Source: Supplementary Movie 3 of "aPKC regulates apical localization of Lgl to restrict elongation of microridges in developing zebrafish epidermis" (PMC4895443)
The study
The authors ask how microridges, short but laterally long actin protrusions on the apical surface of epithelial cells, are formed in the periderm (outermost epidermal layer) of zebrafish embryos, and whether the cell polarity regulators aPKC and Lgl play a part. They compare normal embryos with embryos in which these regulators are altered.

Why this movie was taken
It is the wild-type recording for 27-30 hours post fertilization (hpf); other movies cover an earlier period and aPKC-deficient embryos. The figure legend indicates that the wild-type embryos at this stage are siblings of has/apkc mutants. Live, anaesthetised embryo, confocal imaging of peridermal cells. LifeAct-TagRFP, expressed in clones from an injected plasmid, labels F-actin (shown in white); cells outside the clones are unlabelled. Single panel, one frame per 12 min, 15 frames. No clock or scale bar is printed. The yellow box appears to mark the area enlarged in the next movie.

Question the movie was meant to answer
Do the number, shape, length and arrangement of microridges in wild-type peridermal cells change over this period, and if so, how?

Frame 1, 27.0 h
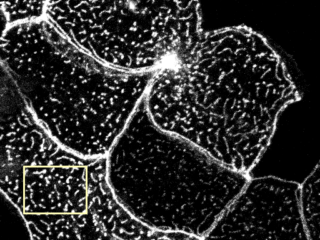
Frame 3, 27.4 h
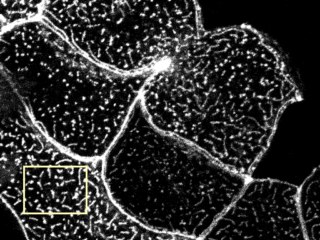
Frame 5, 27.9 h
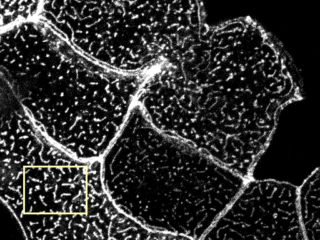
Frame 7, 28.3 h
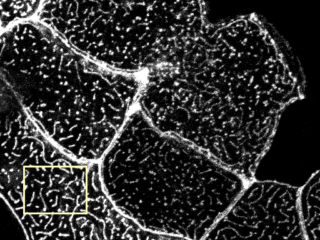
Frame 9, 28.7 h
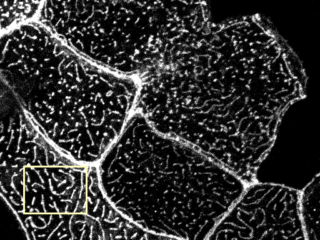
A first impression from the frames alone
Two lobes with no belt between them and a widening waist: possible regressing cytokinesis, or fusion of two periderm cells. Seen: at 27.0 h an intense LifeAct focus with a halo sits opposite a sharp notch in the outer border, and only a narrow waist separates the lobes. No junctional belt crosses the waist in any frame. The focus then withdraws until about 28.7 h, the waist widens and the notch stays. If the lobes are one cell, the bright corner is only a bend in a two-cell border, where strong vertex-like actin is unexpected unless it was once a three-cell vertex or furrow tip. Known: a completed division leaves a new junction between daughters, whereas failed furrows regress and fused epithelial cells lose their shared border. Inference: the waist may be a one-sided furrow that is opening again, or the site of a lost border, leaving a binucleate periderm cell. A neighbour's corner withdrawing from one oddly shaped cell fits equally well so far.

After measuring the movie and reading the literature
Skin cell's pinched waist widens without clear border
In the living skin of a zebrafish embryo, one two-lobed surface cell loses a dense actin knot beside its narrow waist and the waist doubles in width over three hours with no clear border forming between the lobes, which may be a cell division that was abandoned, although no division, nucleus or earlier history was recorded.

The tests that would prove a failed division cannot be run here: no frames before 27.0 h, no nuclear or membrane label, no deeper planes. What follows rests on one cell, in one of six movies looked at.

The periderm is the thin outer skin of the zebrafish embryo. One labelled wild-type cell has two lobes joined at a waist. At 27.0 h an intense actin focus with a halo of short ridges lies on one side, where a neighbour's corner points in, with a sharp notch opposite. The first reader's description holds. The focus withdraws about 48 px, mostly by 28.7 h, the notch persists, and the distance between them grows from 50 to 106 px. The focus smears and dissolves into ridges.

No belt is visible across the waist. Measured, the brightest route across it rivalled the clone's outer border in frame 3 (130 against 125). Routes in other directions from the focus were mostly similar, so a ridge-rich halo explains most of this, but the notch direction was brightest in frame 3 and marginally so in four later frames. A faint remnant is not excluded.

Movie 13 holds the best comparison. Another wild-type periderm cell loses its ridges, forms an actin bar and contracts it to a similar starburst, yet its neck narrows from 79 to about 30 px. That likeness, with the opposite direction, makes an incomplete division my first guess, at about 40%. It also counts against: the only filmed furrow did not reopen, and its bar spanned the neck, whereas this focus is one-sided.

A neighbour's corner relaxing beside one odd-shaped cell is nearly as likely (33%). Smaller actin-rich corners without a division appear in Movies 5 and 15. Fusion is possible (17%): lobe brightness starts unequal, 163 and 135, and ends at 103 and 103 while neighbours brighten, but both lobes dim and no step marks the waist.

In the parts I read, the source paper uses this movie only for ridge lengthening; Figs 1g and 4a show small crops, and the supplement's text has no match for division. The nearest paper opened shows bridge and furrow regression giving multinucleate cells in the precursor layer of rab25 mutants; ridge behaviour in normal division at 30 hpf is also known. At most, one possible wild-type case a day later is new, and its cause is untested.

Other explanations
A. Corner withdrawal beside one normal, oddly shaped cell (vertex relaxation, or a scar after a small cell left). About 33%. For: explains every pixel without a division; the withdrawal slows like relaxing tension. Actin-rich corners without a division do occur: a bright corner and a short thick two-cell bar in Movie 5, a bright vertex spike in Movie 15, and a small bright patch at the frame edge in Movie 1, frames 5-9; none was measured. Against: by eye none of these matches the size and halo of this focus.
B. Fusion of two periderm cells, border lost before 27.0 h. About 17%. For: notch and focus sit like the ends of a lost border; lobe brightness converges 163/135 to 103/103; the weak excess toward the notch could be a remnant. Against: no border caught; no step at the waist; the right lobe dims too, where mixing should raise it.
C. A division going on normally, belt below the apical plane. About 8%. For: weak or deep junctions could be missed. Against: other borders are visible and the waist widens.
D. Artefact (drift, frame order, bleaching). About 2%. Notch stays while focus moves; ridges lengthen in the direction the paper reports; neighbours brighten.

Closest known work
NEAREST, opened in part: PMC8034978 (Rab25, eLife 2021). In the enveloping layer, the periderm's precursor, rab25b mutants show bridge regression giving binucleate cells (5/23), furrow membrane snapping back in multinucleate cells (6/21), and bridges torn open by stress nearby; non-sister fusions are also counted, wild type included (value not in the text read). Differs: gastrula, mutant, nuclei and membranes labelled. Left as new: at most one possible case in a wild-type 27-30 hpf embryo, unproven.
PMC4309568 (microridges in vivo, 2015; opened in part): ridges shrink before cytokinesis and return during furrowing at 30 hpf. Same stage and cell type; no failure in the passages read.
PMC10958491 (asynthetic fission in zebrafish skin; opened in part): extra division without DNA replication in larvae; differs.
Campinho et al. 2013: recalled lead on fusion under tension, not found in a check, not read.
Seven searches found no wild-type periderm furrow regression at this age; the search covers titles and abstracts only.

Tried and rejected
- Cheapest-path belt test: first suggested a near-continuous trace at frame 3; routes in other directions explain most but not all of it. Left as unresolved at the level of a faint remnant. Within-lobe controls in frames 9-15 were too few (n ≤ 6) to use.
- Lobe brightness as proof of fusion, or of one shared cell: converges, but no step and both lobes fall; decides neither.
- Automatic tip tracking jumped between focus and smear (frames 7-8); the smoothed focus maximum was used.
- Movie 13 values in frames 25-26 precede the furrow and are meaningless; frames 35-36 are affected by a neighbouring flap.
- Bright fibres at the bottom of Movie 15 (lgl1 morphant): considered as a furrow; cut by the frame edge, unclear.

